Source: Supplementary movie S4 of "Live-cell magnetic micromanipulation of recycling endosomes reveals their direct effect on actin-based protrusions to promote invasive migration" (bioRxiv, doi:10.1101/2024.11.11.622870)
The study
The authors use magnetic nanoparticles and a magnetic tip to move Rab25 recycling endosomes inside living A2780 human ovarian cancer cells, and ask what endosome position does to the cell.

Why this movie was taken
It tests the method in cells migrating in 3D cell-derived matrix. Cells express Rab25 from its own locus (doxycycline, 72 h), tagged with mCherry and an anti-GFP nanobody that binds GFP-coated magnetic nanoparticles (GFP-MNPs), delivered by microinjection. The tip is repeatedly repositioned; CK666 (100 µM, Arp2/3 inhibitor) and SMIFH2 (5 µM, formin inhibitor) are added during filming, as labelled. Left: Rab25 (red), inset GFP-MNPs (green). Middle: brightfield with F-actin (Lifeact-iRFP670); the black shadow is the tip. Right: Rab25 (red-hot) with F-actin (grey), inset F-actin. Arrowheads were added by the authors. Spinning-disk confocal, about 128 min, a frame every 30 s, printed clock apparently h:min:s; scale bar 20 µm. The file opens with a title card.

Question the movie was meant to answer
Do Rab25 vesicle distribution, F-actin and cell shape change when the tip is moved, and do the inhibitors alter this?

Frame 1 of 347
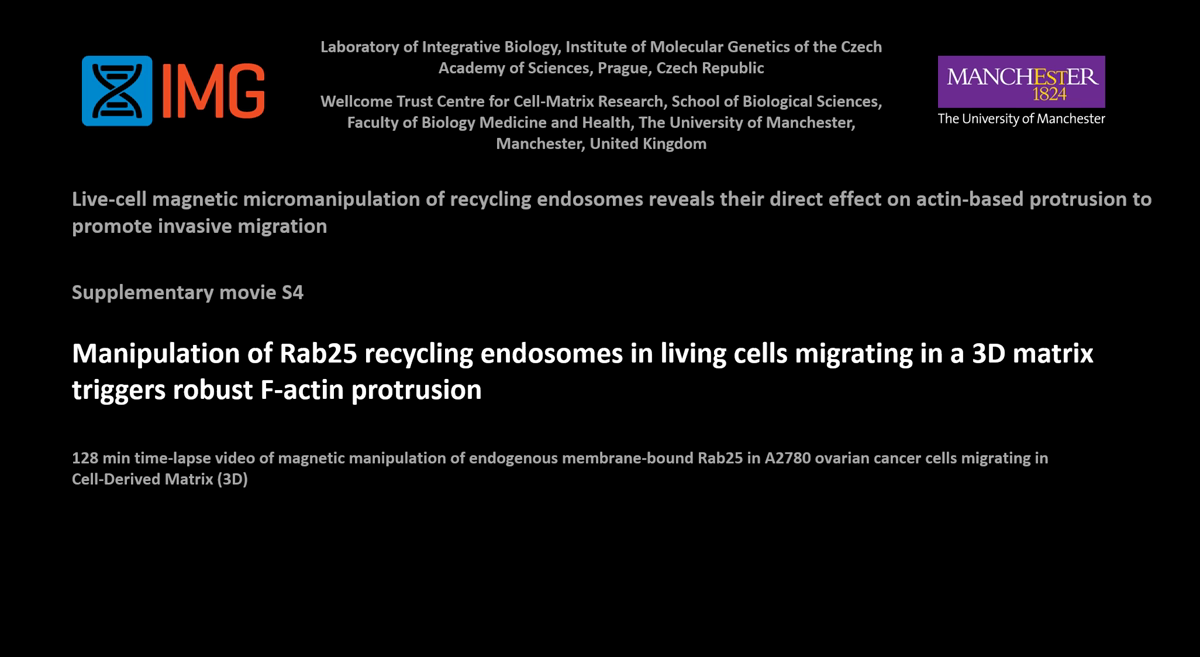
The system is an A2780 ovarian cancer cell moving through cell-derived matrix, a fibrillar scaffold in which it must push out actin-based protrusions to advance. Rab25, a Rab11-family GTPase, sits in its GTP-bound form on recycling endosomes, which return internalised cargo to the plasma membrane. In earlier work on these cells, Rab25 bound α5β1 integrin, kept its recycling near the front of the cell and promoted invasion with long pseudopods. That correlation leaves open whether the endosomes drive protrusion or merely collect where it occurs.

Here Rab25 carries mCherry and a nanobody that captures GFP-coated magnetic particles, so a magnetic tip can pull the endosomes against their usual motor transport and tethering while Lifeact reports F-actin. If endosome position is instructive, actin should assemble where Rab25 accumulates and follow when the tip moves. CK666 then tests the need for Arp2/3-nucleated branched networks, and SMIFH2 the need for formin-built linear filaments, although SMIFH2 also inhibits some myosins.

No cell is visible yet: this frame is a title card, so the starting Rab25 distribution, actin organisation and cell shape are unknown. Its statement that manipulation triggers robust F-actin protrusion is the authors' conclusion, still to be checked against the frames.

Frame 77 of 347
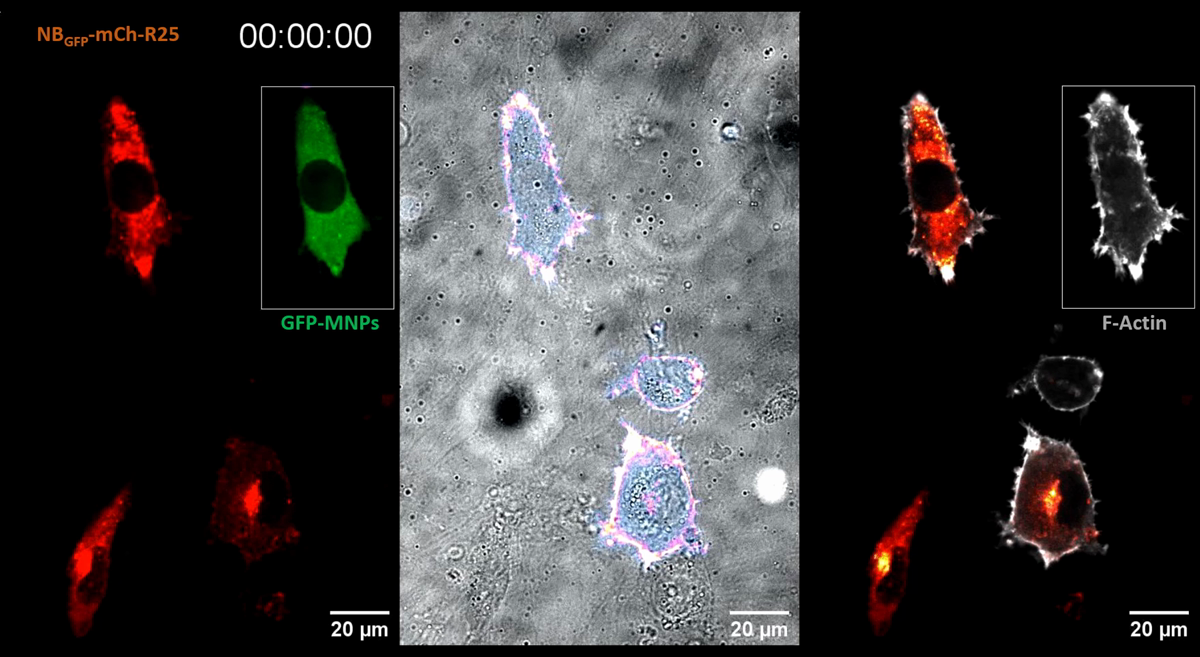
The injected cell is already polarised as filming begins (clock 00:00:00): it is elongated, with F-actin in the cortex, in short spikes along its flanks and in dense patches at both ends. Rab25 is spread as puncta and haze on both sides of the nucleus, with bright accumulations at both ends, and at the lower, spikier end very bright actin coincides with one of them. No magnetic tip is in view, only small dark bodies that are probably debris, so this overlap is more likely the cell's own polarity than a magnetic effect.

GFP-MNPs fill the cytoplasm but not the nucleus, as expected for particles too large to pass nuclear pores. Their nearly even spread, with only a small brighter patch at the spikier end, suggests many are not yet concentrated on endosomes.

Two neighbours, probably uninjected, keep Rab25 in a compact cluster beside the nucleus, the usual place for a recycling compartment. The injected cell's wider scatter could reflect particle binding, or simply cell-to-cell variation.

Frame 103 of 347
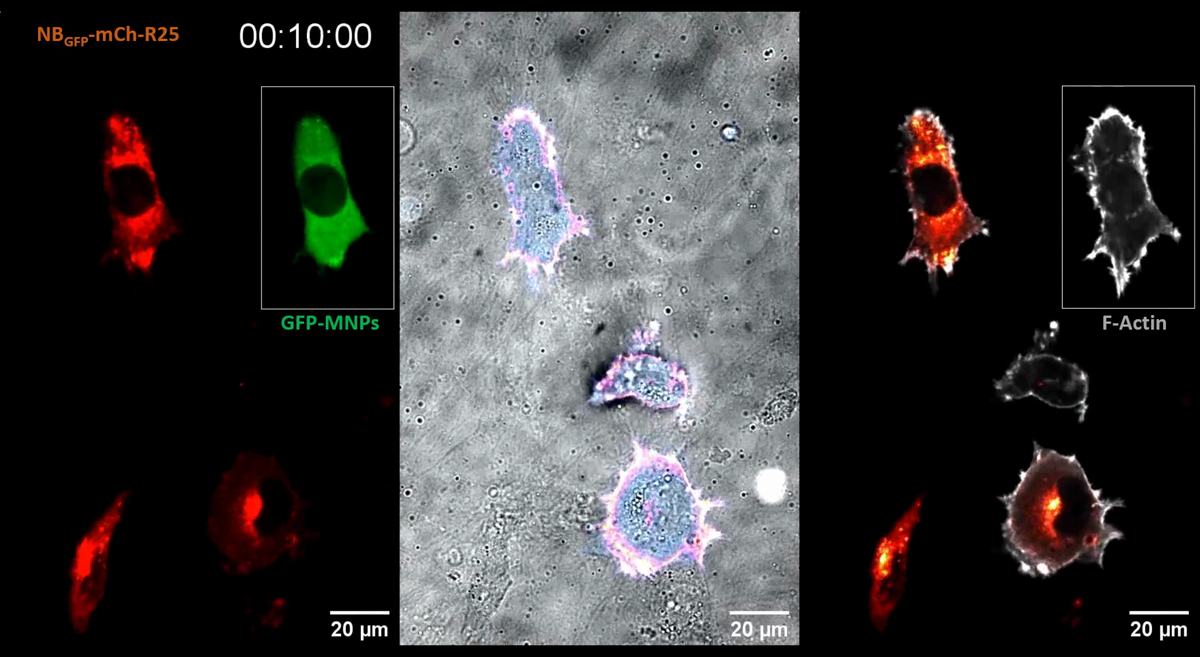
The injected cell reshapes its actin while its Rab25 endosomes stay divided between both sides of the nucleus. Its far end draws in by roughly 6 µm and becomes blunter under a continuous F-actin rim, while the opposite end, already rich in Rab25, extends a thin, faint actin process a few micrometres beyond the endosomes. This fits slow migration, with assembly at one end and probably actomyosin contraction at the other, but the front is not yet settled.

The larger neighbour is an informative comparison: it loses its long corner protrusion, rounds up and grows spikes on another flank, yet its Rab25 stays clustered beside the nucleus. Actin turnover on this timescale therefore does not require large-scale Rab25 relocation.

No tip-sized shadow has entered: the dark bodies drift steadily across the field, one of them onto the smaller neighbour, and are probably debris. GFP-MNPs are also still mostly diffuse, apart from a bright patch beside Rab25 at the process base. These ten minutes are best read as near-baseline behaviour, so the slight rise of Rab25 on one flank, from about 10% to 13% of the total, sets the drift expected without a magnet.

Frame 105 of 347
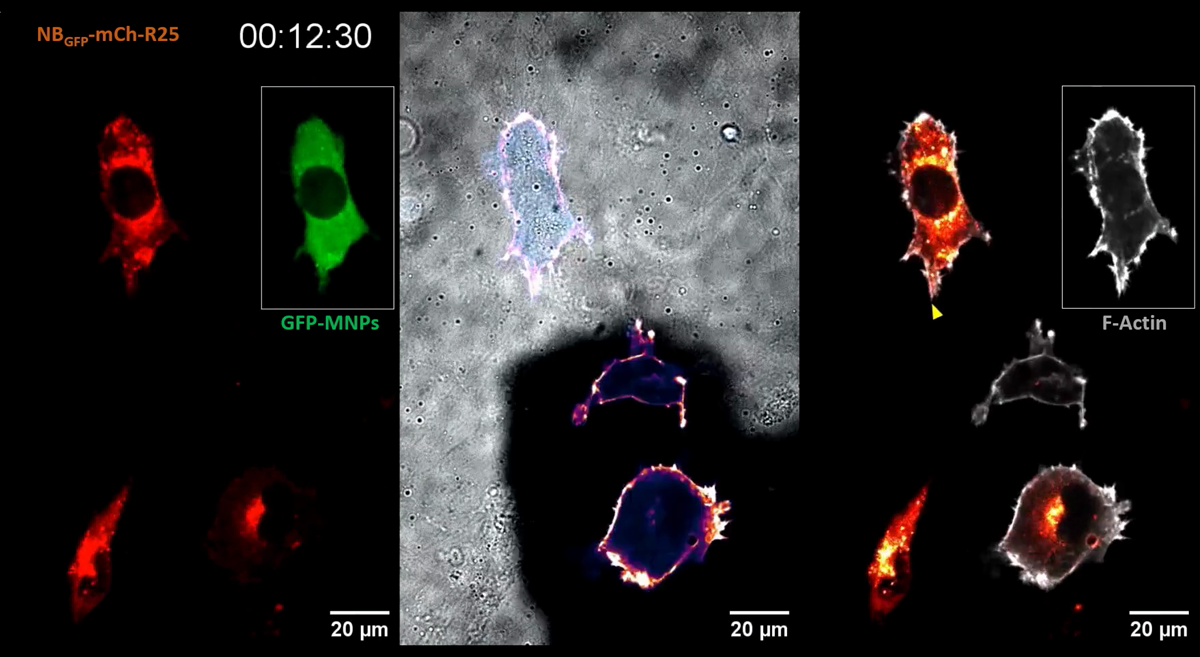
The injected cell's thin process now shows strong F-actin, Rab25 and GFP-MNPs together. At 10:00 only faint F-actin ran beyond the endosomes; at 12:00 all three signals reach well into the process, almost to the arrowed tip. The actin extension may have come first, with Rab25 and cytoplasm following, but all of them brighten across the same two-minute gap in the record, so a focal shift into the plane of the process is as likely as endosome transport. Rab25 still occupies both sides of the nucleus.

The magnetic tip enters only at 12:30, as a broad shadow covering both neighbours with its edge nearly 20 µm from this process. Thirty seconds is too short to credit the magnet with a protrusion that was already there.

The larger neighbour, directly beneath the tip, keeps Rab25 beside its nucleus while its edge remodels, as expected if it lacks particles.

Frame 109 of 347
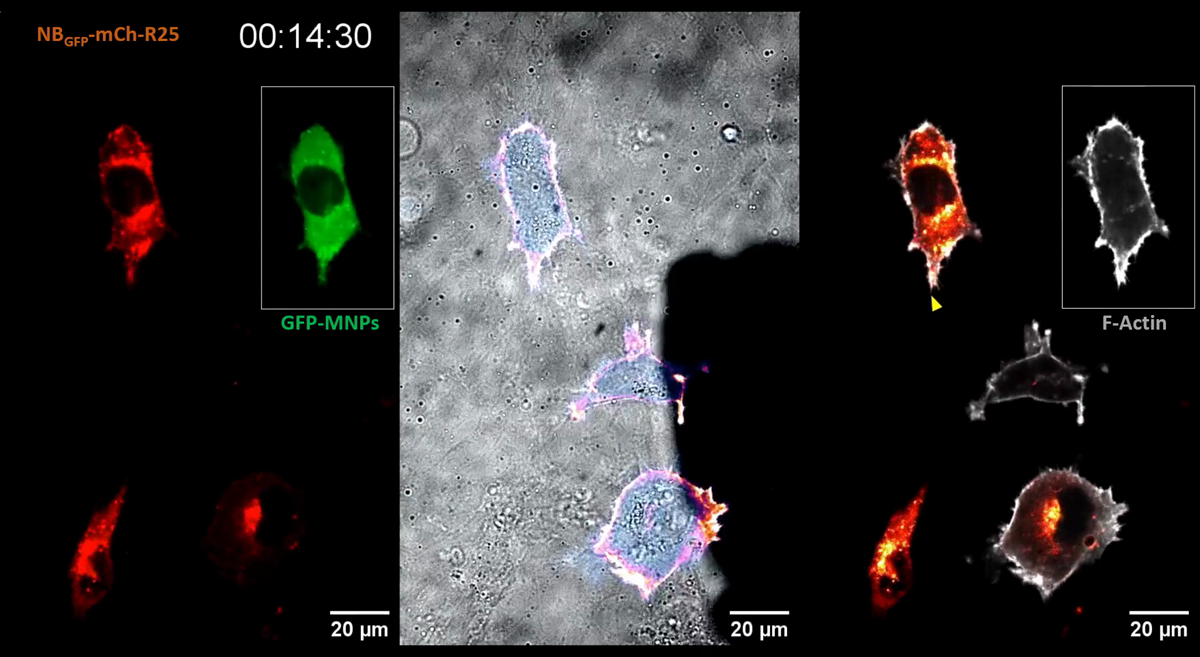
The injected cell shortens modestly at both ends instead of extending toward the magnet. Its blunt far end draws in by about 3 µm, the Rab25-filled process pulls back by a similar amount, and a small spike beside the process flattens, all gradually over two minutes. Dense F-actin still runs along the process, so the protrusion is not collapsing. Cortical actomyosin contraction is a probable cause, but a slight focal shift could add to it.

Rab25 endosomes remain on both sides of the nucleus, and GFP-MNPs are mostly diffuse with the first bright specks, so there is no clear redistribution toward the tip. The tip is being positioned meanwhile: its shadow moves sideways and now lies roughly 45 µm from the process and about 30 µm from the nearer flank. Magnetic force falls steeply with distance, so weak pull may explain the lack of movement, and this is not a fair test of attraction yet.

The larger neighbour keeps its juxtanuclear Rab25 and spiky margin as the shadow uncovers it, so the passing tip does not visibly disturb it.

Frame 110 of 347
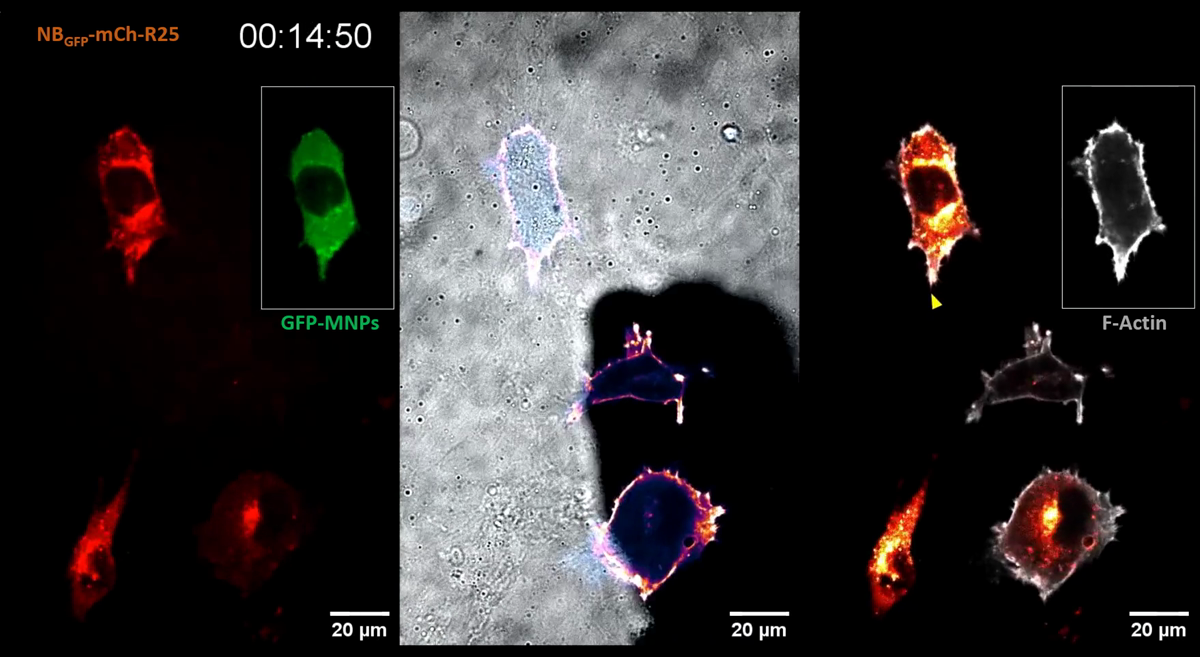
The injected cell continues the slight shortening of the last two minutes, about 1 µm at each end, and keeps its actin-rich process and its Rab25 endosomes on both sides of the nucleus. The larger change is the force acting on it. The magnetic tip moves in beside the process, closing the gap from roughly 45 µm to just over 20 µm, so the pull on particle-bearing endosomes should rise steeply.

GFP-MNPs no longer look uniform: bright specks stand out beside the nucleus and at the base of the process, where Rab25 is also bright. Particles are probably now on endosomes, although restarted imaging may have sharpened them.

Rab25 looks brighter, but it brightens at the same time in the larger neighbour and the elongated cell, so a change in imaging settings is more likely than endosome recruitment or new protein.

Both cells now under the tip's shadow keep their spikes and cortical F-actin, and the larger one keeps its juxtanuclear Rab25, so closeness to the tip has no immediate visible effect on these probably uninjected cells. This frame is therefore a useful starting point for judging whether the injected cell's endosomes move toward the tip.

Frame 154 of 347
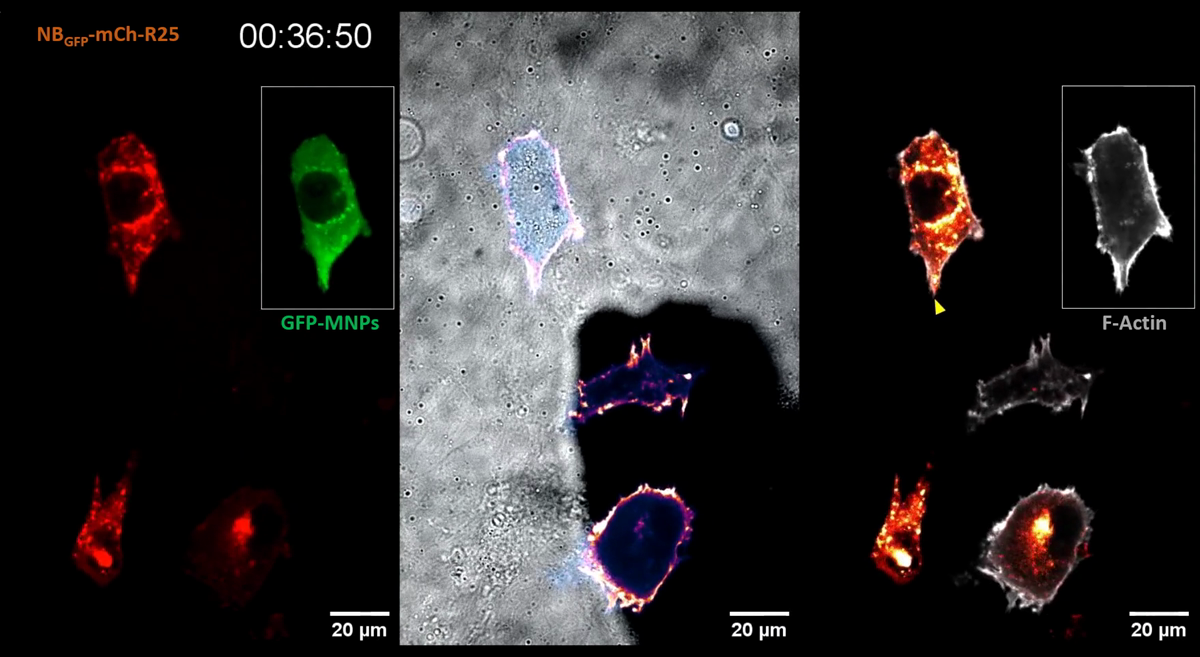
The injected cell now redistributes particles and endosomes toward the magnet while its magnet-facing end slowly reorganises. Over 22 minutes, with the tip held roughly 20 µm away, GFP-MNPs brighten steadily in the process until it is about twice as bright as the far end, up from about 1.3 times, and specks collect around the nucleus. Rab25 moves less toward the cone than to the flank on the tip's side: that flank's share at nuclear level climbs gradually from about 16% to 28%, faster than before the magnet arrived, while the opposite flank stays near 4–5%. Puncta also persist beyond the nucleus, so motors and tethers probably still balance part of the pull. Local thickness may add to the cone's brightness, since the process also changes shape.

The process first shortens slightly, then lengthens by about 3 µm overall, and its base narrows into a smooth, actin-lined cone, while the opposite end draws in by about 2 µm.

Magnetic pull is not the only possible cause of such shape change. The larger neighbour, under the tip, loses the spikes on one flank and shifts by about 5 µm while keeping Rab25 beside its nucleus, and the elongated cell forms a forked end and gathers Rab25 into a bright cluster at its opposite end. Assuming both lack particles, spontaneous movement is as large as the injected cell's.

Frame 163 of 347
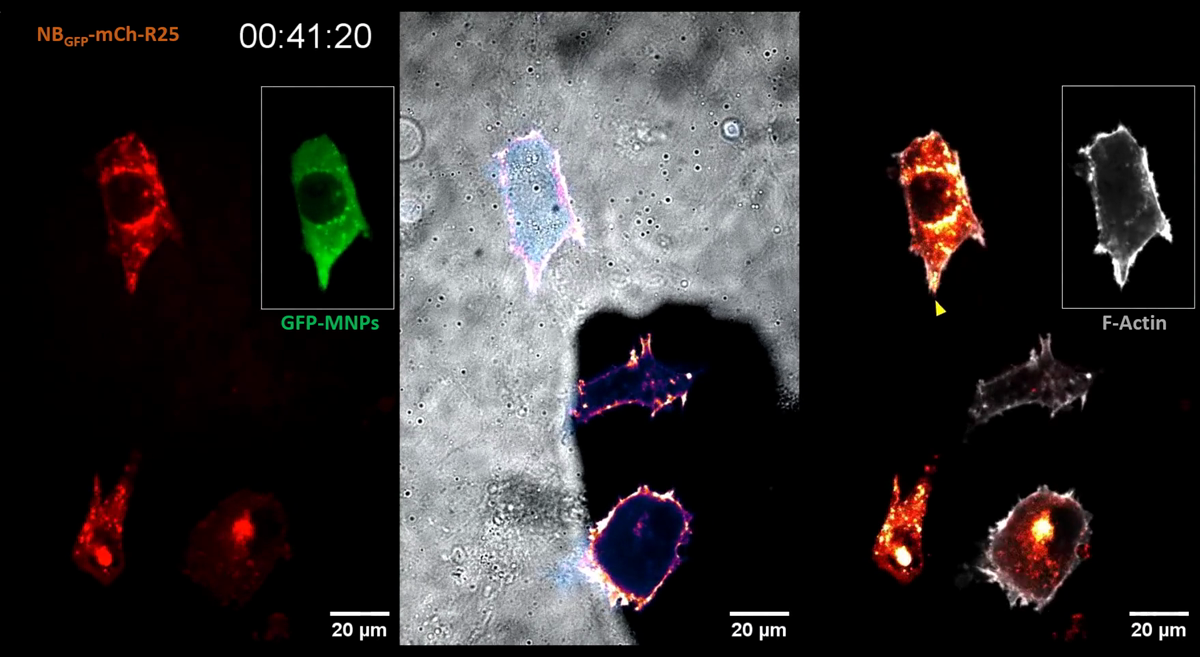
The injected cell holds a nearly steady shape for these four and a half minutes: its magnet-facing cone keeps its length and its dense F-actin, and the opposite end stays put. With the tip still roughly 20 µm away, continued pull produces no new protrusion.

GFP-MNPs continue to build up in the cone, to a little over twice the brightness of the far end. The cone is not lengthening meanwhile, so particle accumulation toward the magnet is a better explanation than a change in cell shape alone. Bright specks line the nucleus and the flank on the tip's side, where Rab25 puncta also lie. Rab25 itself pauses: this flank keeps its share of just under 30%, and endosomes still ring the nucleus and remain in the far end. Free or lightly tethered particles probably move more readily than endosomes held by motors and crowding.

The neighbours under the tip also keep their spikes and outlines, and the larger one keeps its juxtanuclear Rab25. Its Rab25 haze brightens in the last frames together with the injected cell's, so that rise is an imaging change.

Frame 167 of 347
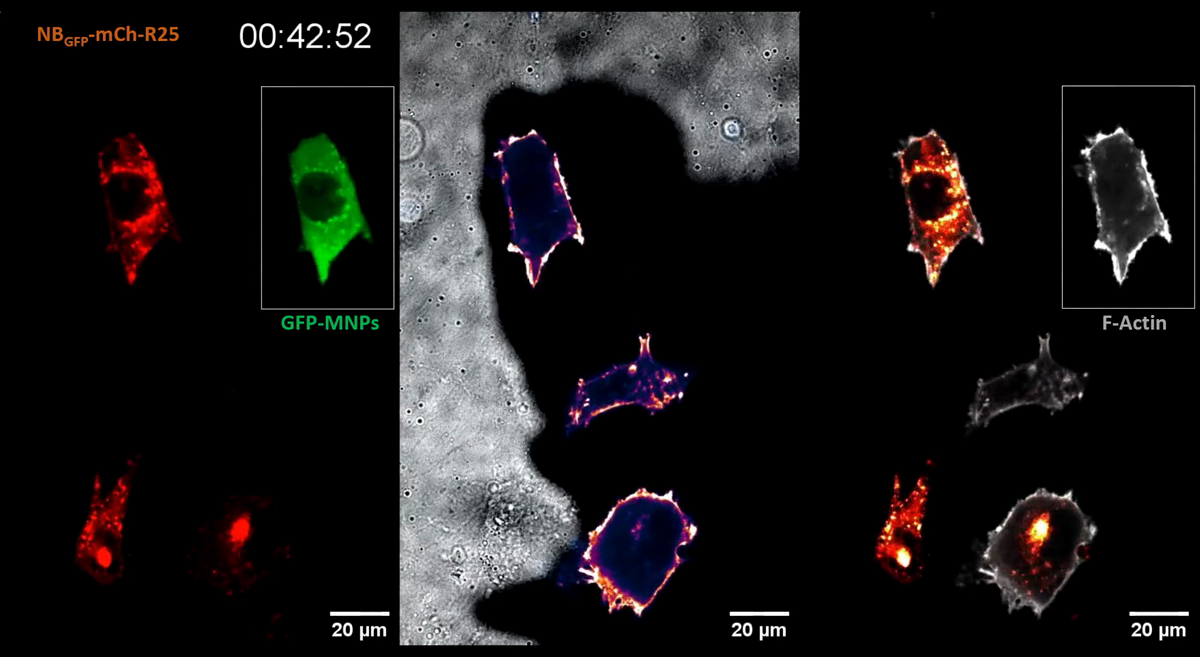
The injected cell's magnetic load is being redirected, and its old front begins to shorten. By 41:52 the tip's edge has closed the roughly 20 µm gap to the end of the process, and by 42:52 its shadow covers the whole cell and ends about 15 µm beyond the blunt far end. Pull that was directed along the cone should now act upward and probably toward the far end, though the tip's height above the cell is unknown.

GFP-MNPs are still brightest in the cone, about twice the far end, with specks along the nucleus and the tip-side flank, so the cell starts this test loaded at its old front. Rab25 endosomes occupy the cone, the rim of the nucleus, the flank and the far end. The process is about 2–3 µm shorter, much of it across a two-second step that also sharpens Rab25 puncta and fades the larger neighbour's haze, so restarted imaging or refocusing accounts for part of it.

This frame is therefore the baseline for a reversal test: if Rab25 position directs actin, endosomes should enrich at the far end before F-actin builds there.

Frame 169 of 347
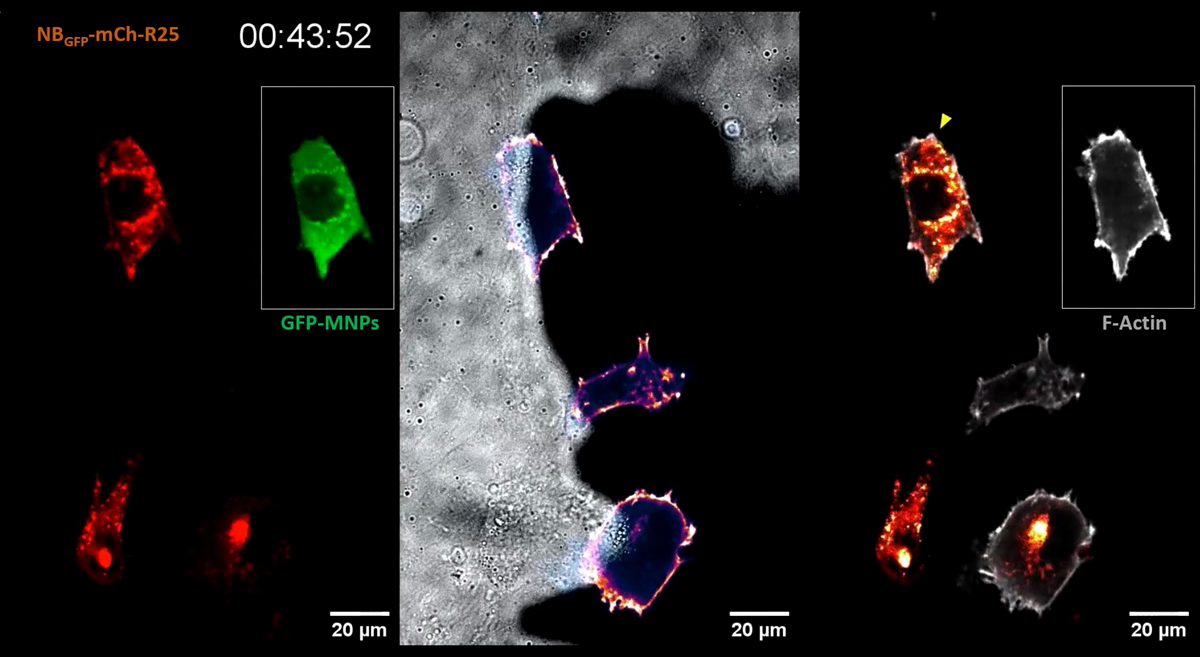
The injected cell shows the first hint of a reversal: its old front is shrinking, and the particles held there begin to leave. The actin-rich process shortens by a little under 2 µm in two similar steps, while the forked neighbour keeps its length, so this is probably real retraction through actin disassembly or actomyosin contraction. GFP-MNPs in the cone start to fade relative to the far end, as expected if the pull that held them there has moved.

Beyond the nucleus, Rab25 puncta fill slightly more of the blunt end, where the authors' arrowhead points, but many remain around the nucleus, on one flank and in the cone, so this is at most partial recruitment. F-actin there stays a thin cortical rim with small spikes, and the end draws in by about 1 µm rather than advancing.

The tip has meanwhile slid sideways by about 15 µm, uncovering one flank but still overlapping the rest of the cell. Pull should therefore be both sideways and upward, and its direction remains uncertain.

